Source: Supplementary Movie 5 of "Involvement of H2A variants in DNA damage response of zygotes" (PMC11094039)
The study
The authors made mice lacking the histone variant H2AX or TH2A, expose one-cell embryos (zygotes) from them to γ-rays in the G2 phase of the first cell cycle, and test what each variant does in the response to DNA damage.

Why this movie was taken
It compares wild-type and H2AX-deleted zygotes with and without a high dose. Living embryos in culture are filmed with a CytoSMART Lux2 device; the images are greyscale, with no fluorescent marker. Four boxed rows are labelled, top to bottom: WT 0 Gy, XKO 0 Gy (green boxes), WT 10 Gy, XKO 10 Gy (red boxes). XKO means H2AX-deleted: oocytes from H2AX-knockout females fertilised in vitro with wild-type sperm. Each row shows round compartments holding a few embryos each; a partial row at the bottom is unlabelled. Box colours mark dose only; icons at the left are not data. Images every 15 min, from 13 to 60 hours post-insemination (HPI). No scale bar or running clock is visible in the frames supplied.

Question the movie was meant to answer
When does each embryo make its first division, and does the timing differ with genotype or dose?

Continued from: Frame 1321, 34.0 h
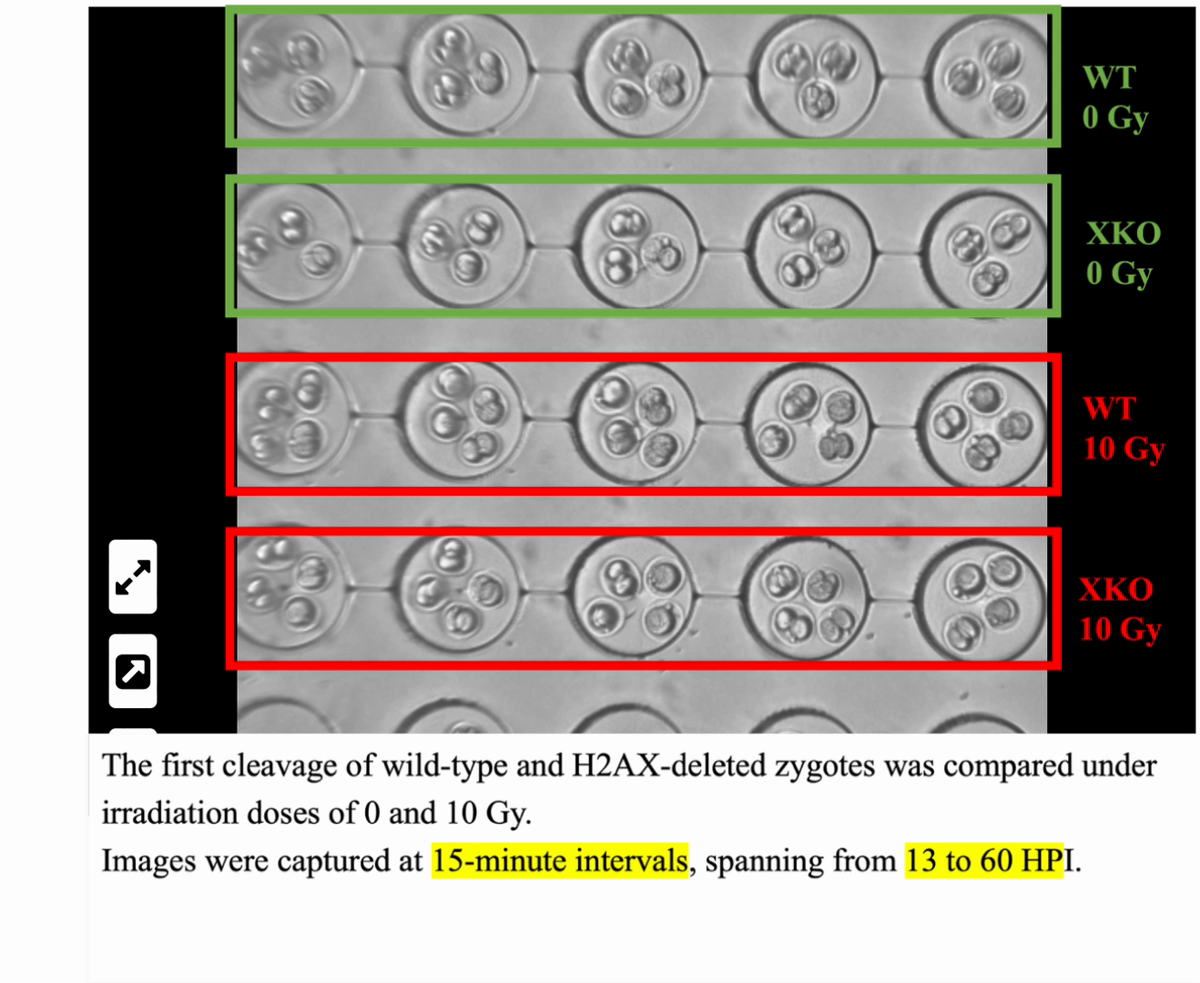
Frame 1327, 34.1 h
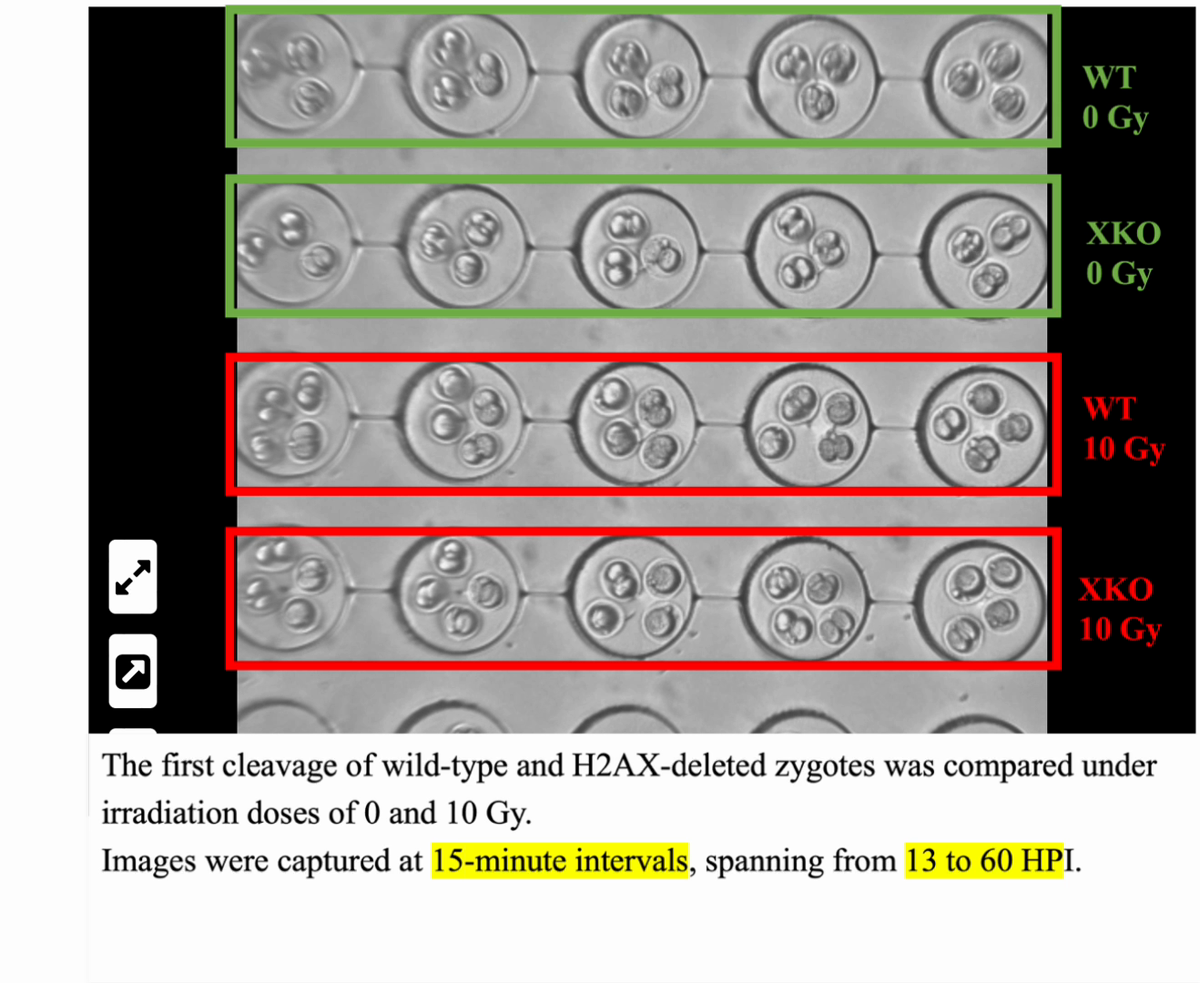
One unirradiated XKO embryo divides one of its two blastomeres within this single 15-minute step, giving a brief three-cell stage. Its sister blastomere stays whole, so the two are out of phase, as is usual for mouse second cleavage. A WT control that had begun to change shape looks more subdivided in the same step. Both fit the second mitosis that is spreading through the unirradiated embryos.

No irradiated zygote makes a first cleavage. The WT embryos that became two-lobed near 33.7–34 h keep their shape, except one whose uneven lobes are still shifting. That argues against a momentary distortion in the stable ones, but the interval is too brief to separate true cleavage from fragmentation. The remaining single cells in both irradiated groups stay rounded, with no furrow or lysis, so they are presumably still held before mitosis, although viability cannot be judged.

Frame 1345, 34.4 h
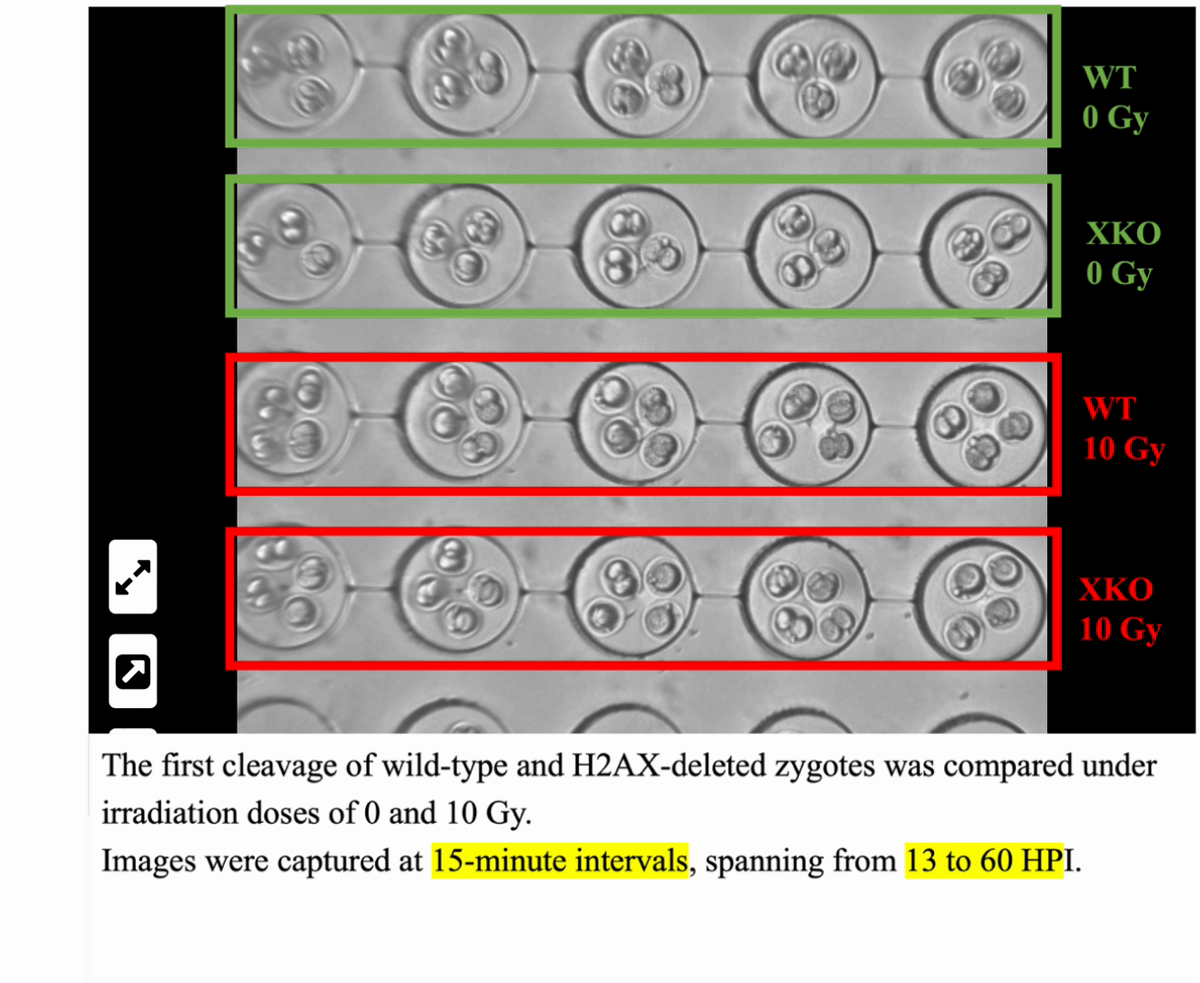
The unirradiated embryos continue through their second mitosis, now most visibly in XKO. The XKO embryo that had three cells at 34.1 h divides its second blastomere by 34.4 h, so the sisters cleave about a quarter of an hour apart. A second XKO embryo, in another compartment, starts to subdivide in the same step, and a third changes the arrangement of its lobes. WT controls change less because most have already divided.

I see no new first cleavage in either irradiated group. The remaining single cells stay rounded, consistent with continued arrest, while slight changes in cytoplasmic texture do not show mitotic entry. The late two-lobed WT embryos persist, which modestly favours cleavage over a passing distortion. The irradiated XKO embryo that gained a boundary near 34 h rearranges its lobes but keeps them, which supports a second division there.

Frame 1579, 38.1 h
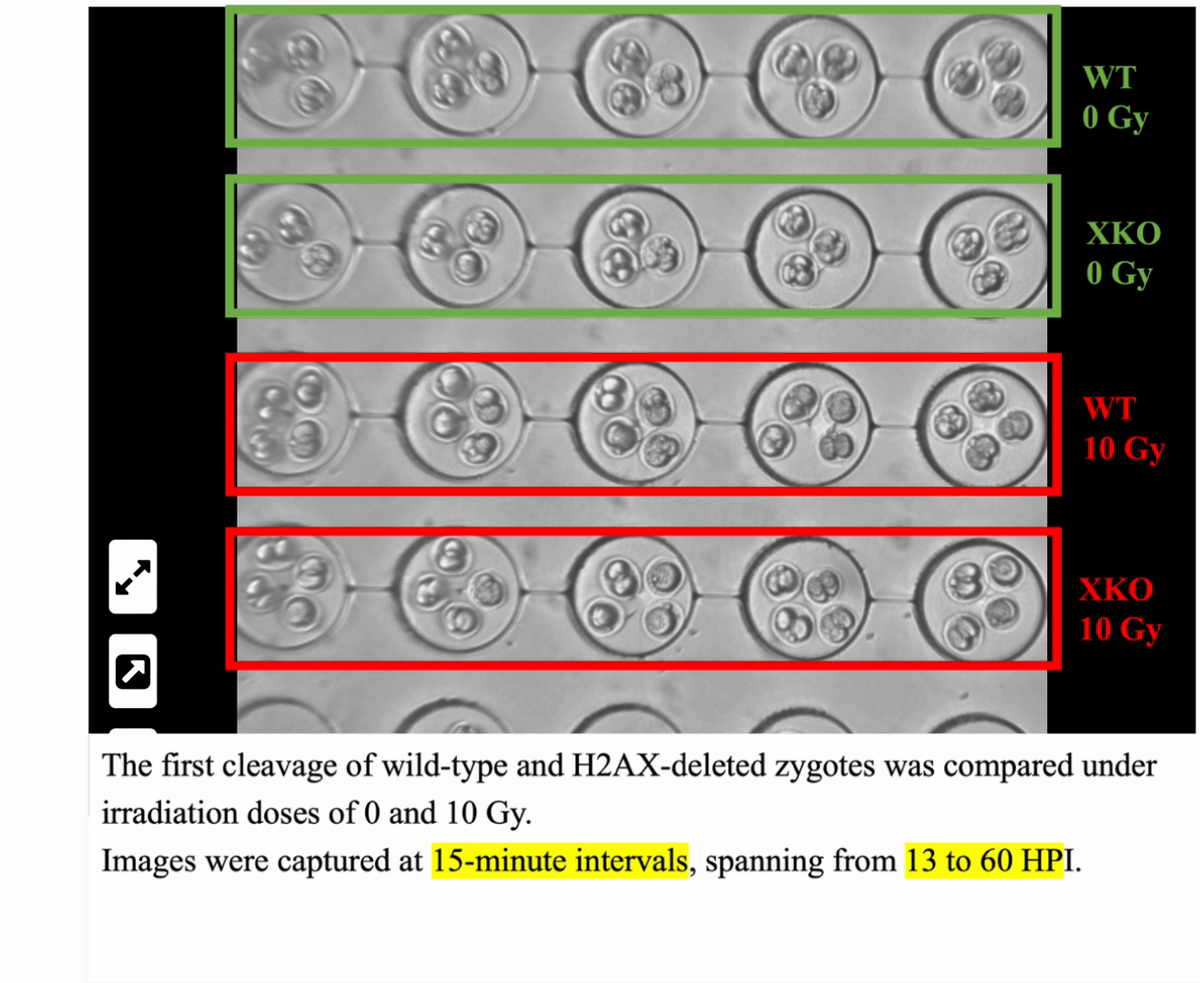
Release from G2 is finishing in irradiated WT and is starting again in irradiated XKO. In WT 10 Gy, round cells become two blastomeres near 34.7 and 35.4 h, leaving one zygote that has never changed. In XKO 10 Gy, one round cell divides into two clear blastomeres at about 37.3 h, the first new XKO release since about 21 h.

Other irradiated embryos are not on their first attempt. A WT embryo that deformed and rounded up at 18–19 h becomes multilobed near 35.6 h, and an XKO embryo with the same history does so near 37.3 h. An interval of 17 to 20 h matches a cell cycle, so these cells may have failed cytokinesis and entered mitosis again; several spindle poles would then explain the many lobes, though fragmentation is possible.

Embryos that cleaved early after 10 Gy are also dividing again. Two WT embryos become four-cell-like near 36.7 h and one XKO embryo near 36.4 h, about 18 to 20 h after their first cleavage, close to the control interval. So 10 Gy does not block the second division, and in these embryos barely lengthens it. Whether they repaired their breaks cannot be seen. Nearly all unirradiated embryos of both genotypes have now subdivided.

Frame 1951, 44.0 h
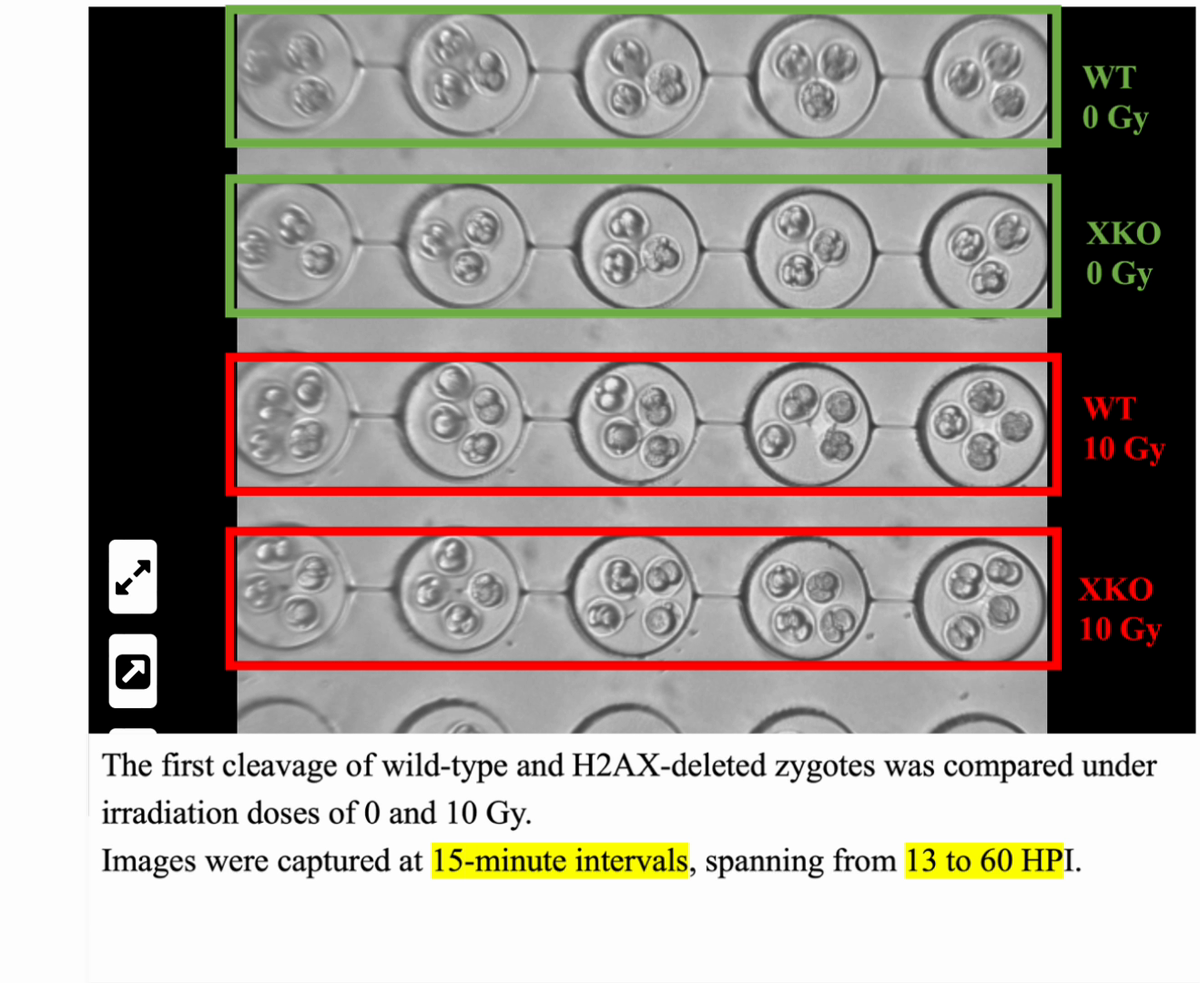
Long-arrested XKO zygotes are still leaving G2, about a day after the unirradiated zygotes did. Three round XKO 10 Gy cells divide in this period, near 39.9, 40.2 and 41.8 h, and keep their new shape, which leaves one XKO zygote that has never cleaved. WT 10 Gy shows no new first cleavage, and one WT zygote still looks single. So the late releases come at about 30–35 h in WT and 37–42 h in XKO, the reverse of the early order. Late XKO arrest presumably rests on H2AX-independent ATM/ATR–CHK1 signalling, until slow repair or checkpoint adaptation lets CDK1 act.

Two other XKO embryos become lobed again near 40 h. Both had started to divide at about 18–19 h and rounded up, so this is probably a second mitosis after failed cytokinesis.

The commonest event is a second cleavage in irradiated embryos that divided early: about six XKO and four WT embryos gain boundaries between 38.5 and 42.5 h, some 19 to 24 h after the first, slightly longer than in controls. In the unirradiated groups, the last XKO two-cell embryos subdivide, and the most advanced WT embryo becomes finely lobed near 42 h, the first sign of third cleavage.

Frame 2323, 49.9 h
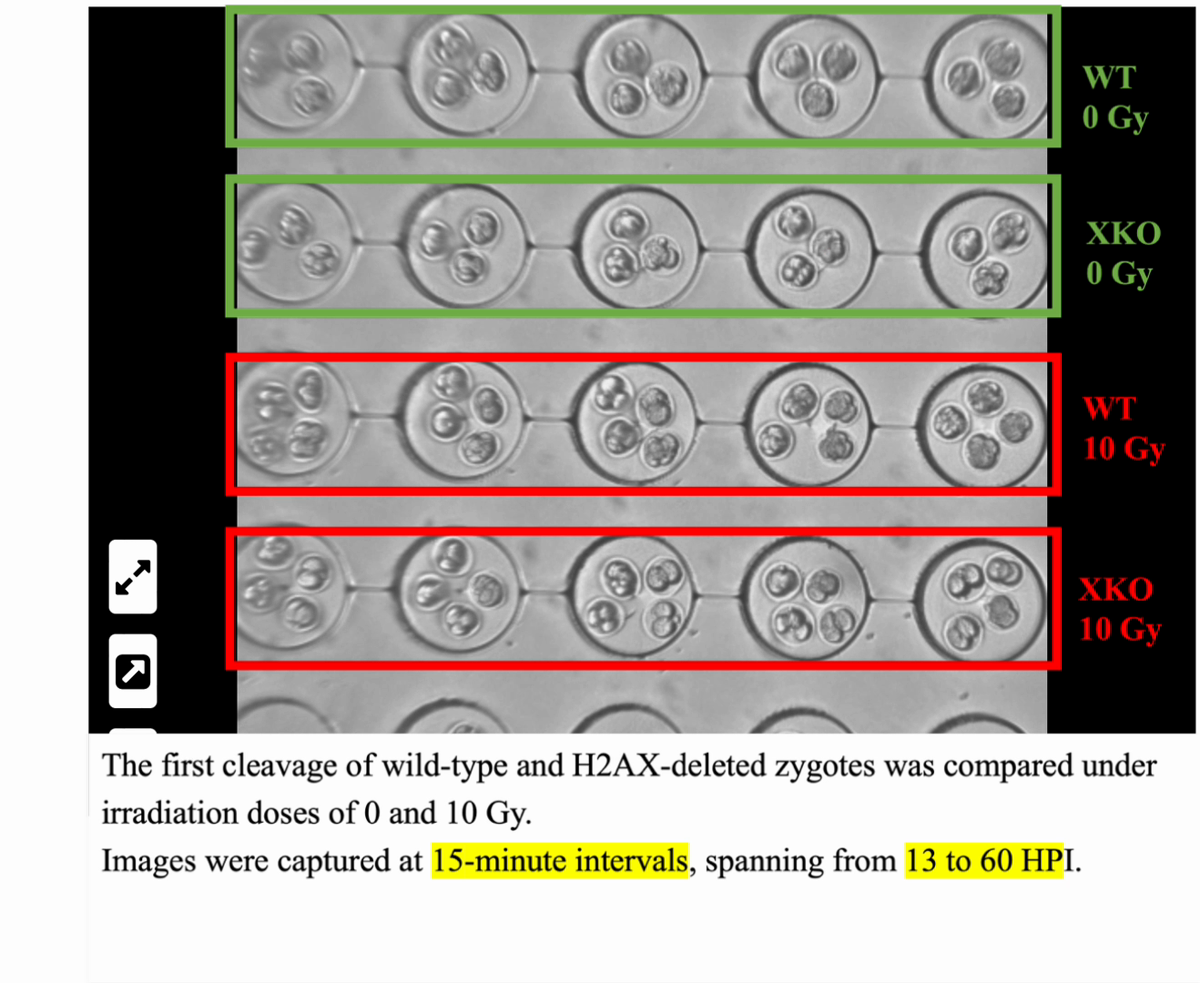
The last undivided XKO zygote now enters mitosis: it stays single through about 49 h and has two clear lobes by 49.5 h, so even a hold of more than a day does not end the ability to divide without H2AX. One WT zygote remains single.

Most WT embryos that were released late now divide again. About eight of them gain boundaries between 46 and 49.7 h, only 12 to 18 h after their first cleavage near 30–35 h, which is shorter than the 17 to 20 h seen in controls. One explanation is that preparations for the second cycle, such as genome activation, went on during the long arrest. The two WT embryos that were four-cell-like by about 37 h also become more finely lobed near 48–49 h, probably a third cleavage. Several XKO embryos that had been slow since their first cleavage at 16–17 h gain lobes by about 47 h. Ruffled outlines in some embryos could still be fragmentation.

The unirradiated embryos of both genotypes are going through their third cleavage. From about 44.5 h one after another becomes finely divided, roughly 11 to 12 h after its second cleavage, although overlapping blastomeres prevent counts.

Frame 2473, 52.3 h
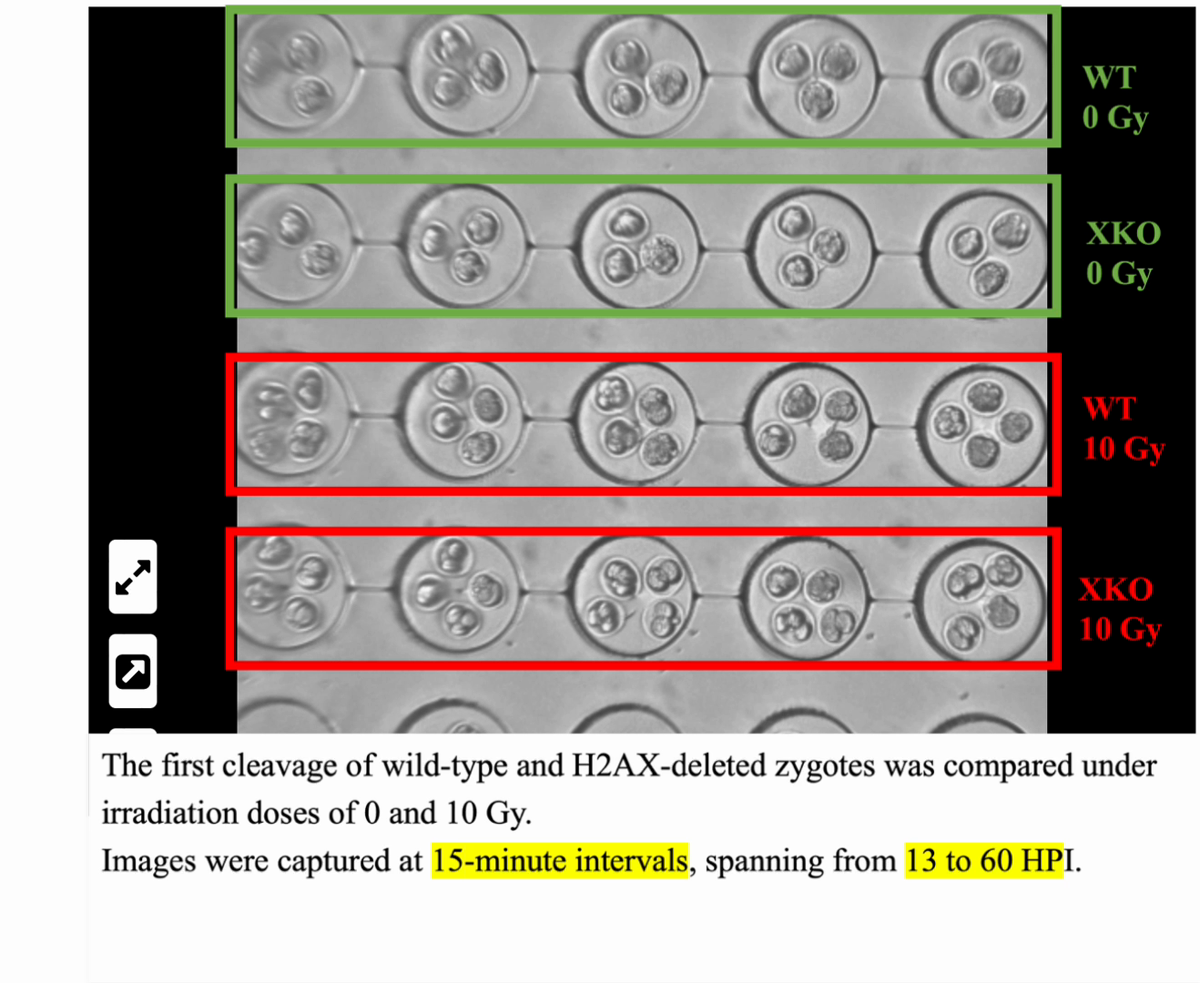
The unirradiated embryos have mostly finished third cleavage, and several now look compacted. A few late XKO embryos are still dividing, becoming finely lobed between about 50 and 51.5 h. Elsewhere the lobes are fading: three or four WT embryos and as many XKO embryos that became finely divided near 45–47 h now have smooth, round outlines that hold for hours. E-cadherin adhesion flattens mouse blastomeres against each other during the eight-cell stage, so this is probably compaction, although cells cannot be counted. The most advanced WT embryo becomes finely lobed again near 51.5 h, about 9.5 h after its third cleavage, probably the start of the fourth, because blastomeres round up and bulge out of a compacted embryo when they divide (PMC2781390). Maternal H2AX loss therefore does not visibly stop undamaged embryos from reaching this stage.

Irradiated embryos lag but still divide. One WT embryo that first cleaved at 35.4 h gains many lobes between 49.5 and 51 h, and one XKO embryo that first cleaved near 40 h subdivides near 51.8 h; both fit a second cleavage. I see no new first cleavage. Several irradiated embryos stay irregular and unchanged, perhaps arrested again or failing.

